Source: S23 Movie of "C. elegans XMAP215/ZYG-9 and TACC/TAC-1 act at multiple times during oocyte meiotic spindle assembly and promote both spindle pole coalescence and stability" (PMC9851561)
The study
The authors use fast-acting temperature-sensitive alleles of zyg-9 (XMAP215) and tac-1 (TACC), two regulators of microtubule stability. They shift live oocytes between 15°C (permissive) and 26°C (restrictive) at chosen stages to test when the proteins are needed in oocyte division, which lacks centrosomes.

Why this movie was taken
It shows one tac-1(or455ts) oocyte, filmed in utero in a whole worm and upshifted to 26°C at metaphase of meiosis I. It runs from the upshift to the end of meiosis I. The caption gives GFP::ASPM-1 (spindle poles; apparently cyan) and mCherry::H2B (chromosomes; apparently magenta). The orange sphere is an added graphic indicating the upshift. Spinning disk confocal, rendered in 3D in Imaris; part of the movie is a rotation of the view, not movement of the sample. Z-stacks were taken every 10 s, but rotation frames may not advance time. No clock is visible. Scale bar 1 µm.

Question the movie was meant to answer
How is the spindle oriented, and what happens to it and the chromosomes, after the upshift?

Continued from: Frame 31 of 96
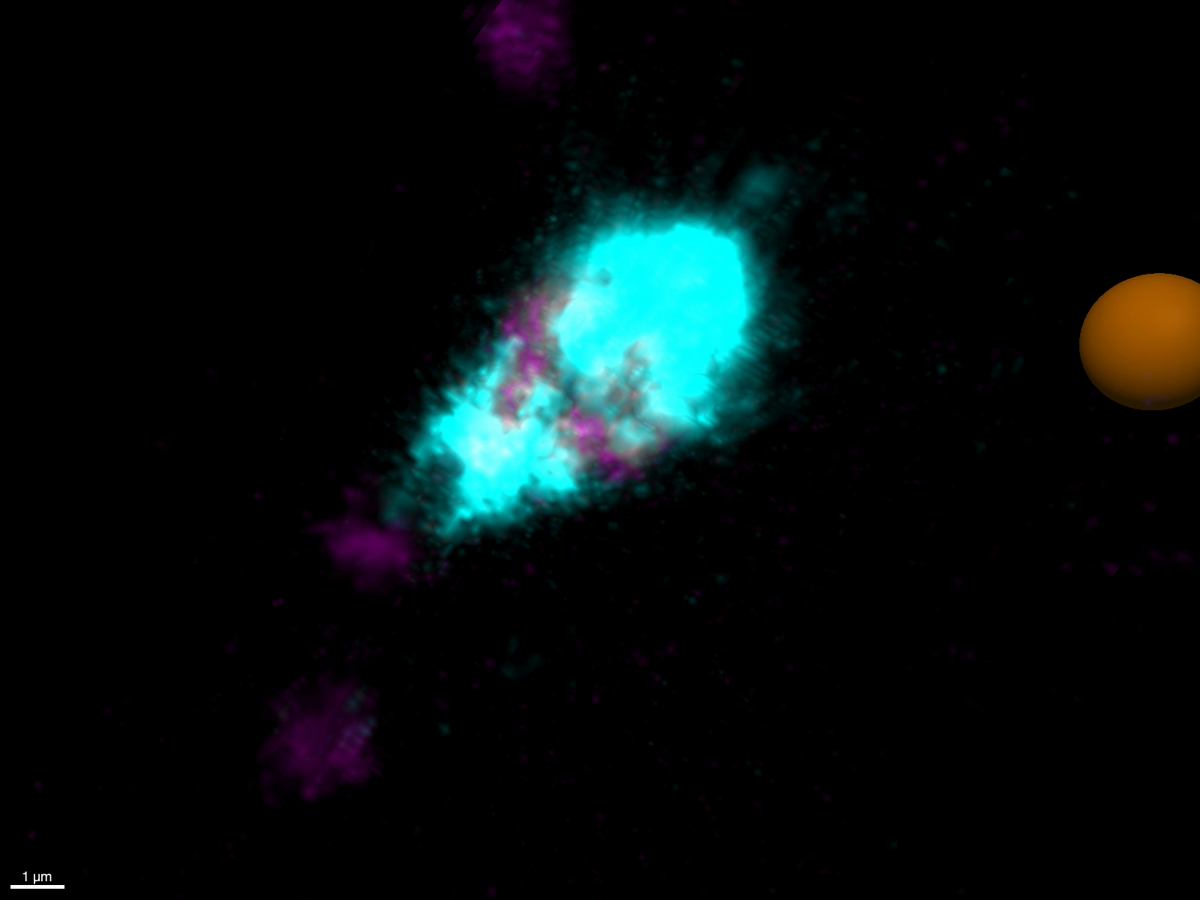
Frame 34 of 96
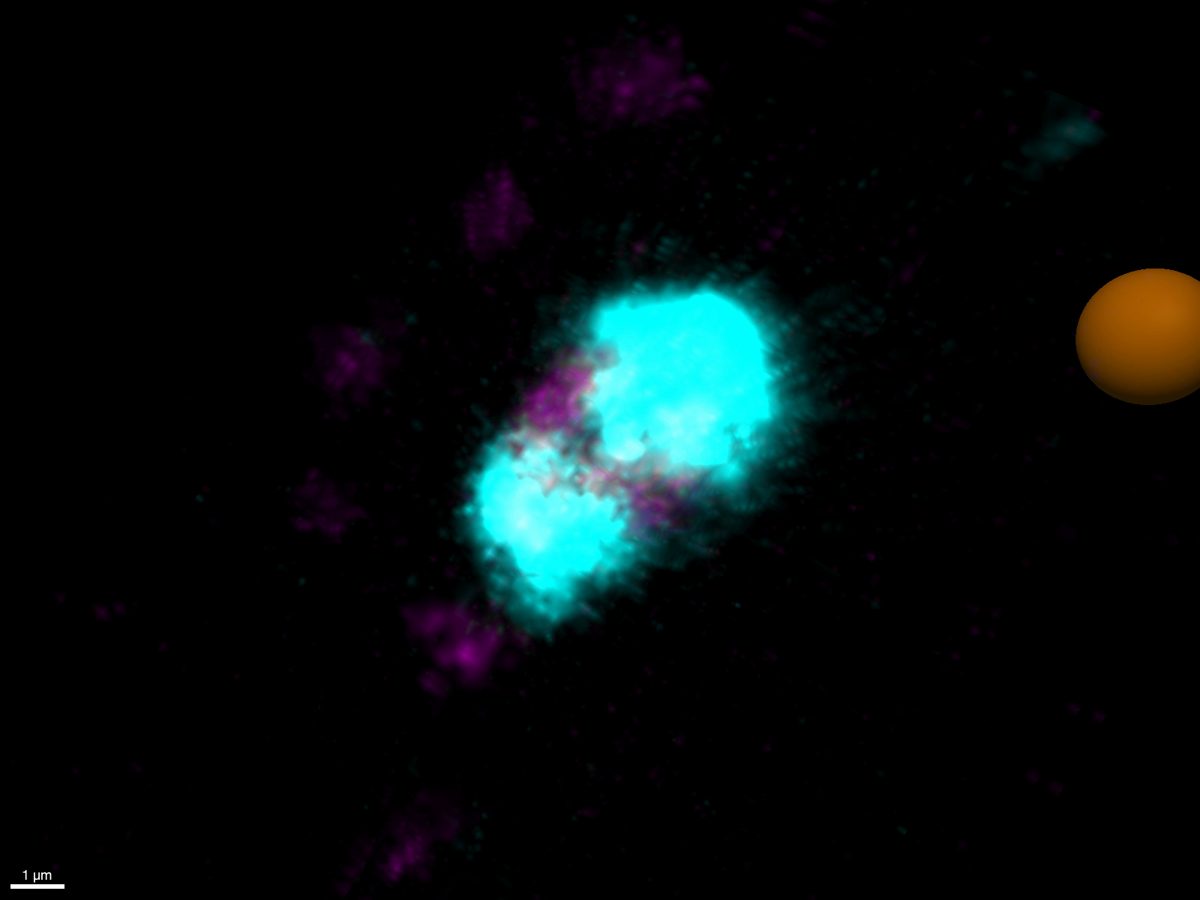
The spindle holds two opposed poles, and its smaller pole appears to be gathering minus ends more tightly. ASPM-1 there goes from a ragged, flared patch to a dense, compact cap, with a clear gap between the poles. This strengthens the case that bipolarity persists after the upshift, although a turn into a more side-on view would also sharpen the pole.

The bivalents stay together, but their band-like look is partly lent by the ASPM-1 caps. H2B still spreads about 4 µm along the projected axis and 3 µm across it, well under both caps, so the metaphase plate remains tilted into depth. Its two files close up into a single mass by the last step.

In that step the poles also draw slightly closer, from about 8 to 7 µm end to end. Wild-type oocyte spindles shorten and rotate before anaphase, so this could be the start of that, but tilt could produce the same change, and one step is not a trend. The projected axis has turned only modestly, and the neighbouring nuclei also shift by about a micrometre or more, so oocyte movement probably contributes. No homolog sets move apart toward the poles, consistent with metaphase.

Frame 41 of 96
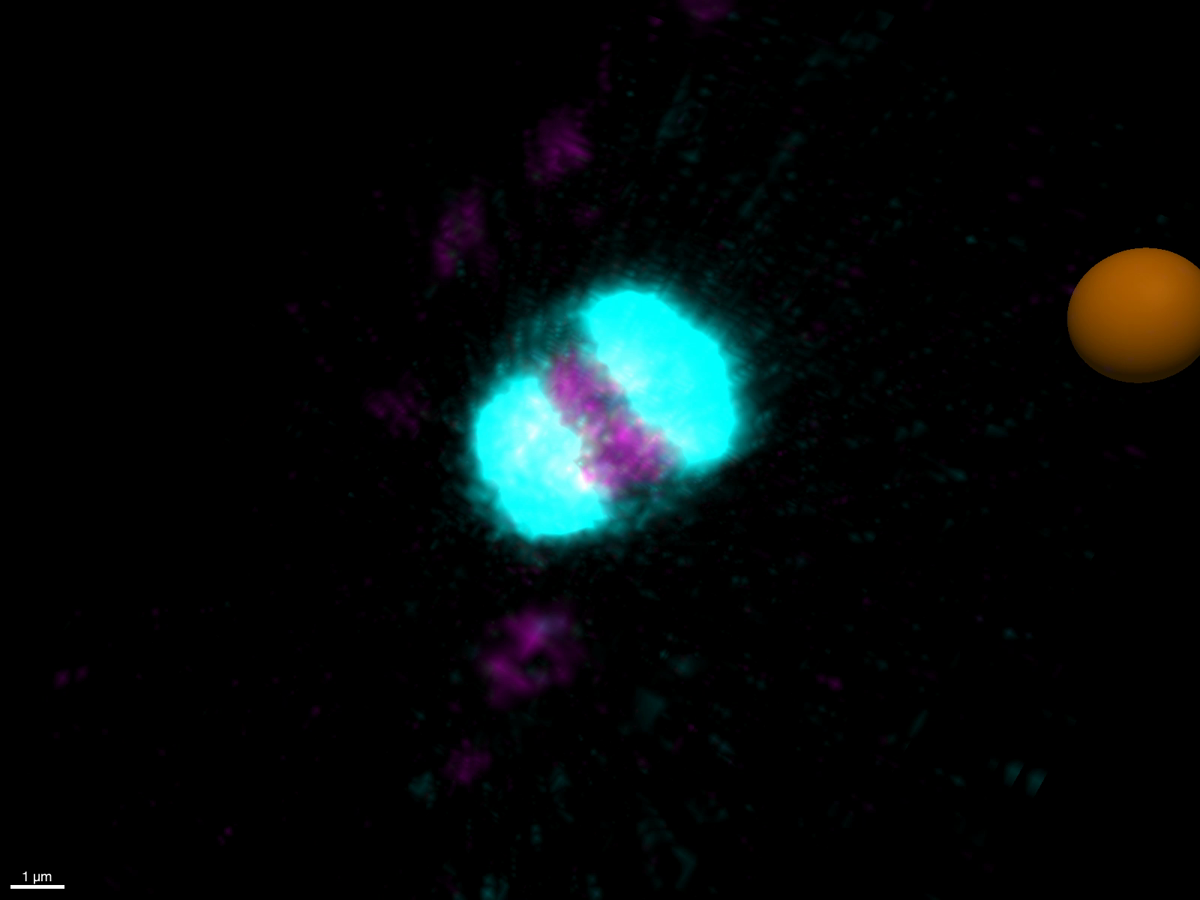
The spindle is probably shortening, as wild-type oocyte spindles do shortly before anaphase. Its pole-to-pole length falls from about 7 to about 5 µm, turning the single step seen earlier into a trend. Tilt into depth could foreshorten it, but should spread the plate along the projected axis; instead the H2B mass also contracts along it, from about 4 to 3 µm. The plate is still seen obliquely: most H2B lies under the ASPM-1 caps, and only the uncovered strip looks like a narrow band. The smaller pole loses its tapered tail, leaving two broad, rounded caps closer in size. This weakens the earlier idea of unequal minus-end gathering.

The spindle axis swings by roughly 10-15° in projection, but a pair of neighbouring nuclei swings about 10° in the same sense, so movement of the oocyte or worm may explain most of it. Rotation of the spindle inside the oocyte is therefore not shown. In wild type, APC activity triggers shortening and rotation follows as shortening continues (PMC10775986); the shortening here fits that, although altered microtubule stability after TAC-1 loss could also contribute. The homologs have not visibly separated.

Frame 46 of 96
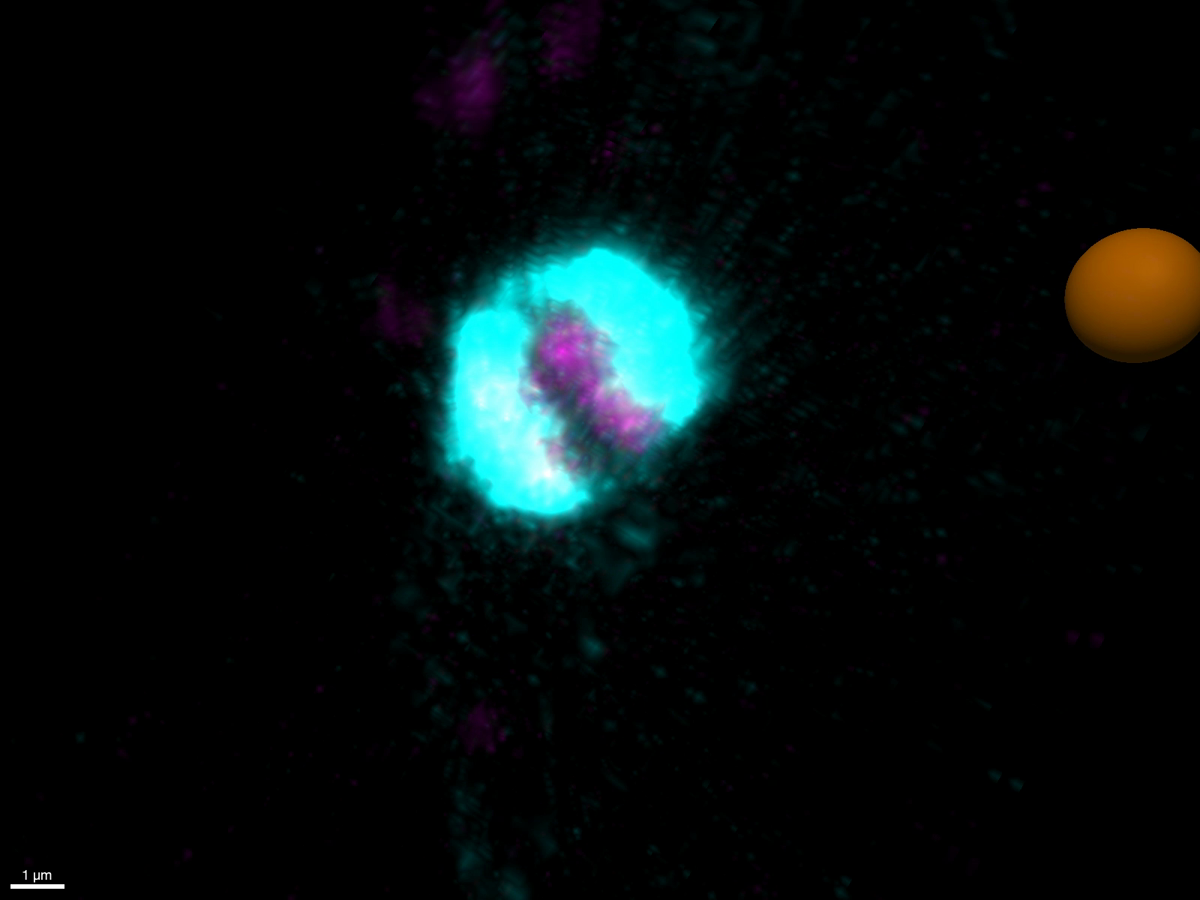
The oocyte has entered anaphase I: its homologs are moving apart into two sets. H2B first breaks from one mass into about four lobes, then in the last frame forms two sets about 1.8 µm apart, one toward each pole, with a dark gap right across the spindle. The set beside one pole is largely hidden under bright ASPM-1, so the chromosomes can look like a single forked band. A gap crossing the whole plate at right angles to the spindle axis is poorly explained by tilting a ring of bivalents. In wild type, this step follows separase cutting the cohesin that holds bivalents together.

Shortening has nearly stopped at about 5 µm. The ASPM-1 caps become crescents curving around the chromosomes and nearly meet along one flank. In wild type, poles broaden around anaphase onset; altered microtubules after TAC-1 loss could also let minus ends spread, as could tilt. The spindle axis shows little further turning, so the earlier swing has not clearly continued.

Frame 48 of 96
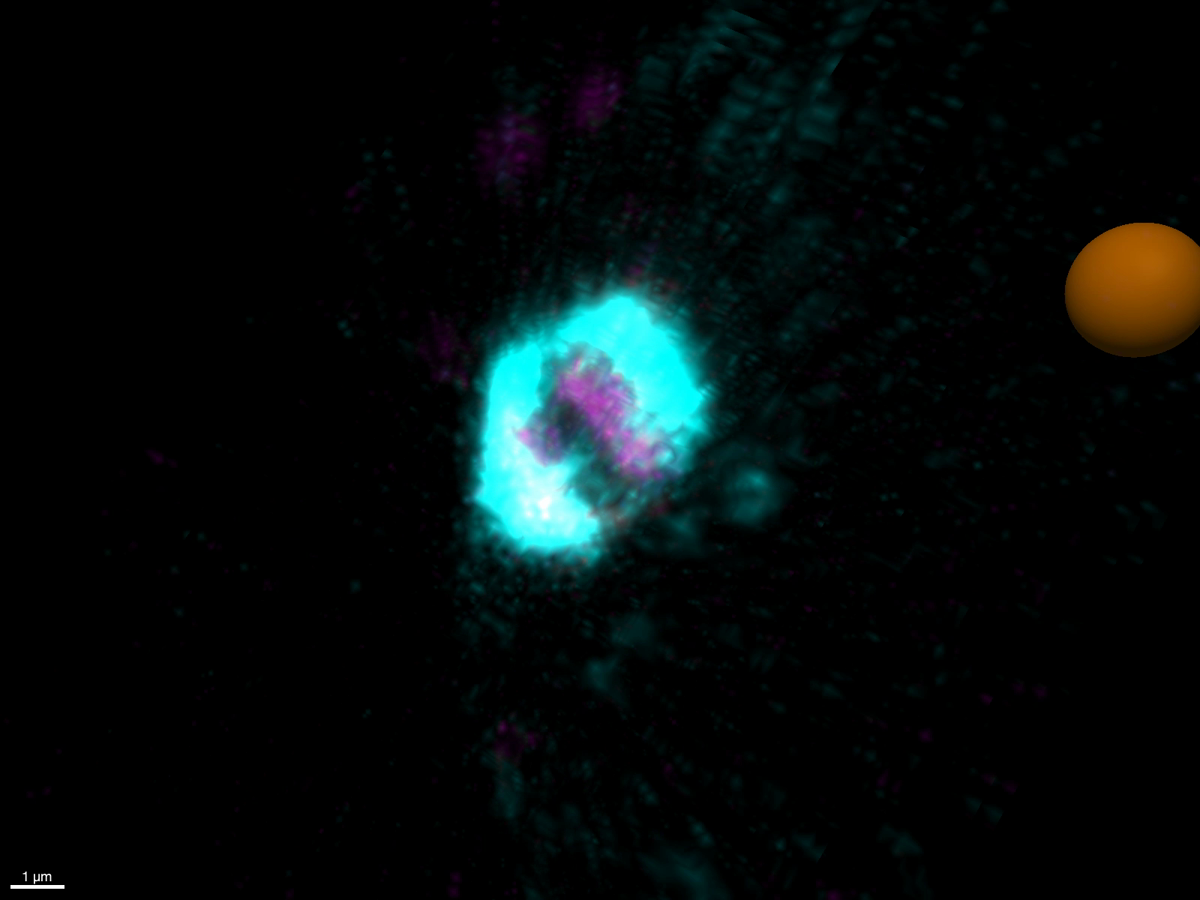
The homologs continue into anaphase I as two comparable sets, still close together, with centres about 1.9 µm apart and a deepening gap between them. One set looks smaller only because most of its H2B lies within the bright ASPM-1 beside it. A faint curved link at one end is probably a neighbouring nucleus crossing the line of sight, since a similar dim body lay near that end a few frames earlier, so it need not be lagging chromatin.

The spindle stays about 5-5.5 µm long, so the chromosomes are approaching the poles without the poles moving apart, resembling wild-type anaphase A. ASPM-1 still curves around the chromosomes, nearly joining the poles along one flank. That could be normal pole broadening or poorer minus-end focusing after TAC-1 loss.

The segregation axis turns by roughly 10° in projection. Neighbouring nuclei shift more than the spindle, so sample movement contributes, but two comparable sets with a clear gap make a tilted plate unlikely.

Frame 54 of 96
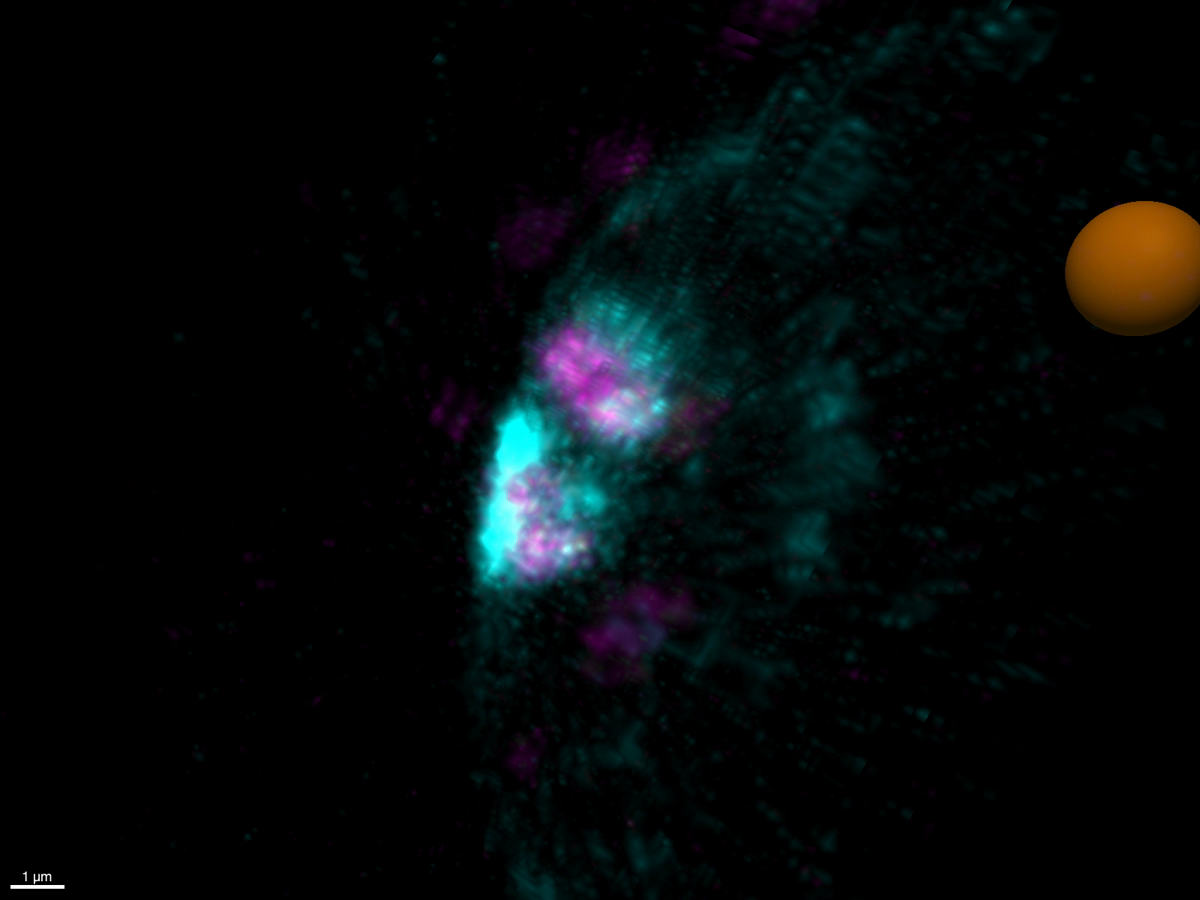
The oocyte is carrying its two homolog sets toward the poles and turning their axis to lie along its edge. Their centres move from about 1.9 to about 2.9 µm apart while the whole spindle stays about 5-6 µm long, as in wild-type anaphase A, which ends near 2.5 µm (PMC5684144). Two-way segregation is therefore under way after the upshift.

ASPM-1 dims around both sets, more completely around the one farther from a bright strip, and thins in the gap. Wild-type poles also disassemble in anaphase; the unequal loss could reflect local stabilisation, TAC-1 loss or depth.

The strip aligns with the edge of the faint cytoplasmic ASPM-1 signal, probably the oocyte surface. The segregation axis swings by about 25° in projection, far more than the roughly 7° turn of neighbouring nuclei, and ends nearly parallel to this edge. Wild-type anaphase spindles instead stand perpendicular to the cortex, so the spindle appears to be turning the wrong way, although depth could mislead. The H2B body that appears beyond the cortical-side set arrives abruptly, so it is probably a neighbouring nucleus rather than a lost chromosome.

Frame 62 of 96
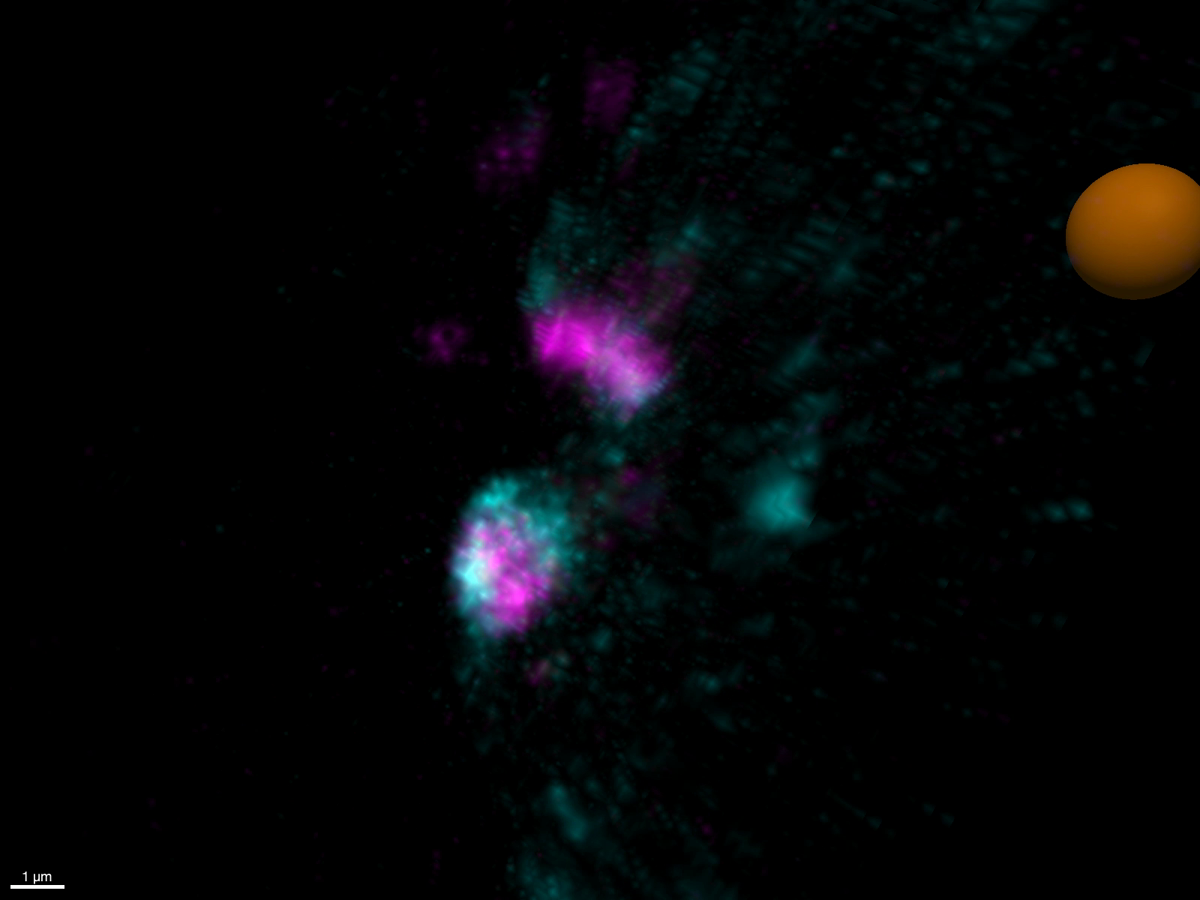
The oocyte is progressing through anaphase I, driving its homolog sets farther apart. Their centres go from nearly 3 to about 4.5 µm apart, quickly at first and then more slowly. In wild type, microtubules between the chromosomes push the sets apart (PMC5684144), and a similar mechanism may operate here, but microtubules are unlabelled. Two-way segregation therefore continues after the upshift, with no visible lagging chromosomes.

Poles are disassembling unequally. The set farther from the cortical strip becomes almost bare of ASPM-1, while the strip fades and becomes a shell around the other set, including its gap-facing side. This makes persistent local stabilisation less likely than delayed disassembly, though depth could contribute.

The segregation axis barely turns in projection, still running largely along the presumed oocyte edge. In the last frames a dark wedge opens at that edge between the sets. It could be the first dip of a polar body furrow, which in control oocytes starts near the onset of anaphase B (PMC10569601), or simply the strip clearing from the gap. The faint H2B body passing the rounded, edge-adjacent set shifts independently of it, supporting its identity as a neighbouring nucleus.

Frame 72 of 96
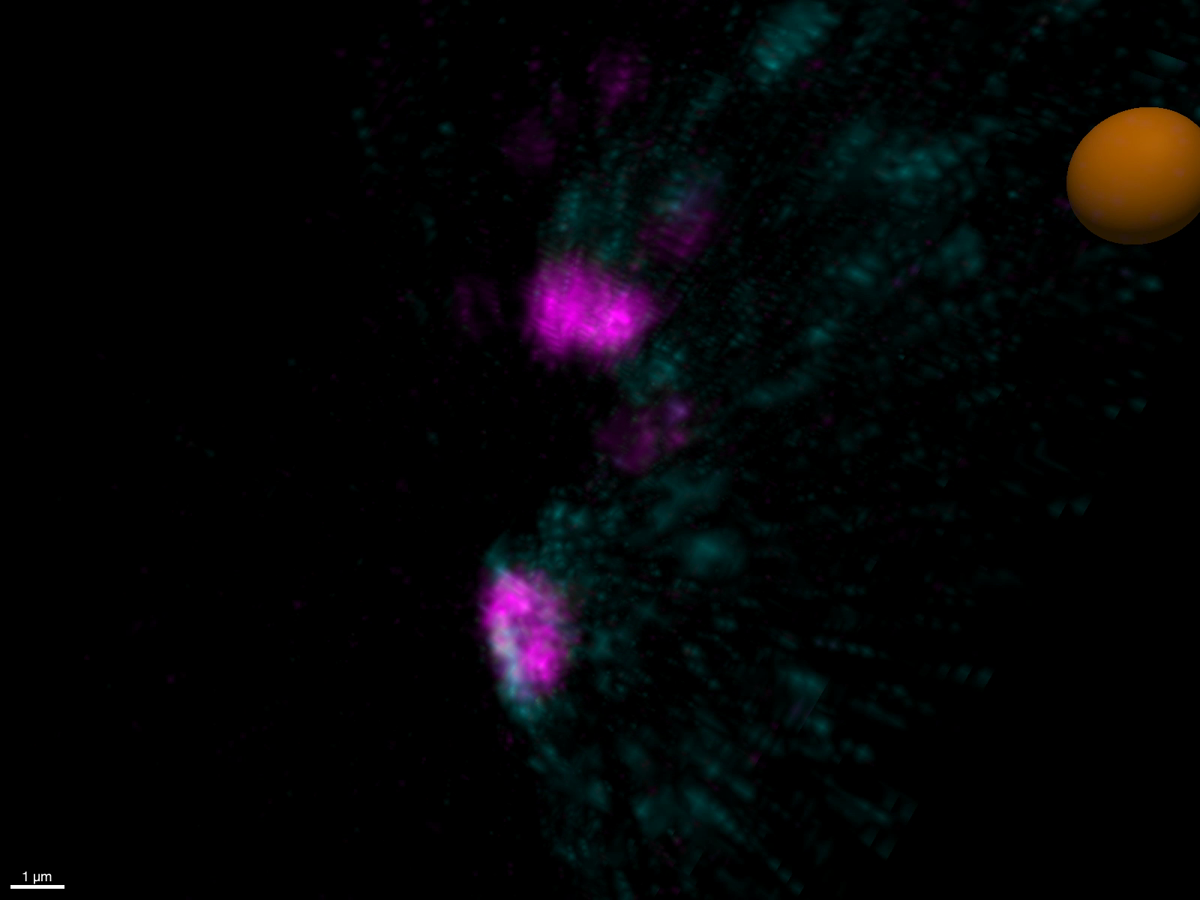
The oocyte is continuing anaphase I elongation while its surface dents inward between the two homolog sets. Their centres move fairly steadily from about 4.5 to 6 µm apart, weakening the earlier impression that separation was slowing. Microtubules between the chromosomes probably provide the push. The edge of the cytoplasmic ASPM-1 signal, which had run along the outer side of both sets, sinks to about 1 µm inside the line joining them, while it stays further out beyond the sets. This is probably a cortical ingression, perhaps a polar body furrow forming between the sets because the spindle lies along the surface. A neighbouring cell pressing in is possible too, and no membrane or myosin is labelled.

The set farther from the former strip loses its last ASPM-1 patch. The other compacts into an oval along the edge, keeping ASPM-1 mainly on its outer flank and as faint specks facing the gap, which favours delayed rather than blocked pole disassembly. The segregation axis turns by only about 10°, toward the edge.

A dim H2B body becomes clearer at the tip of the dent. It is diffuse and off the axis, so it is more likely a neighbouring nucleus than lagging chromatin.

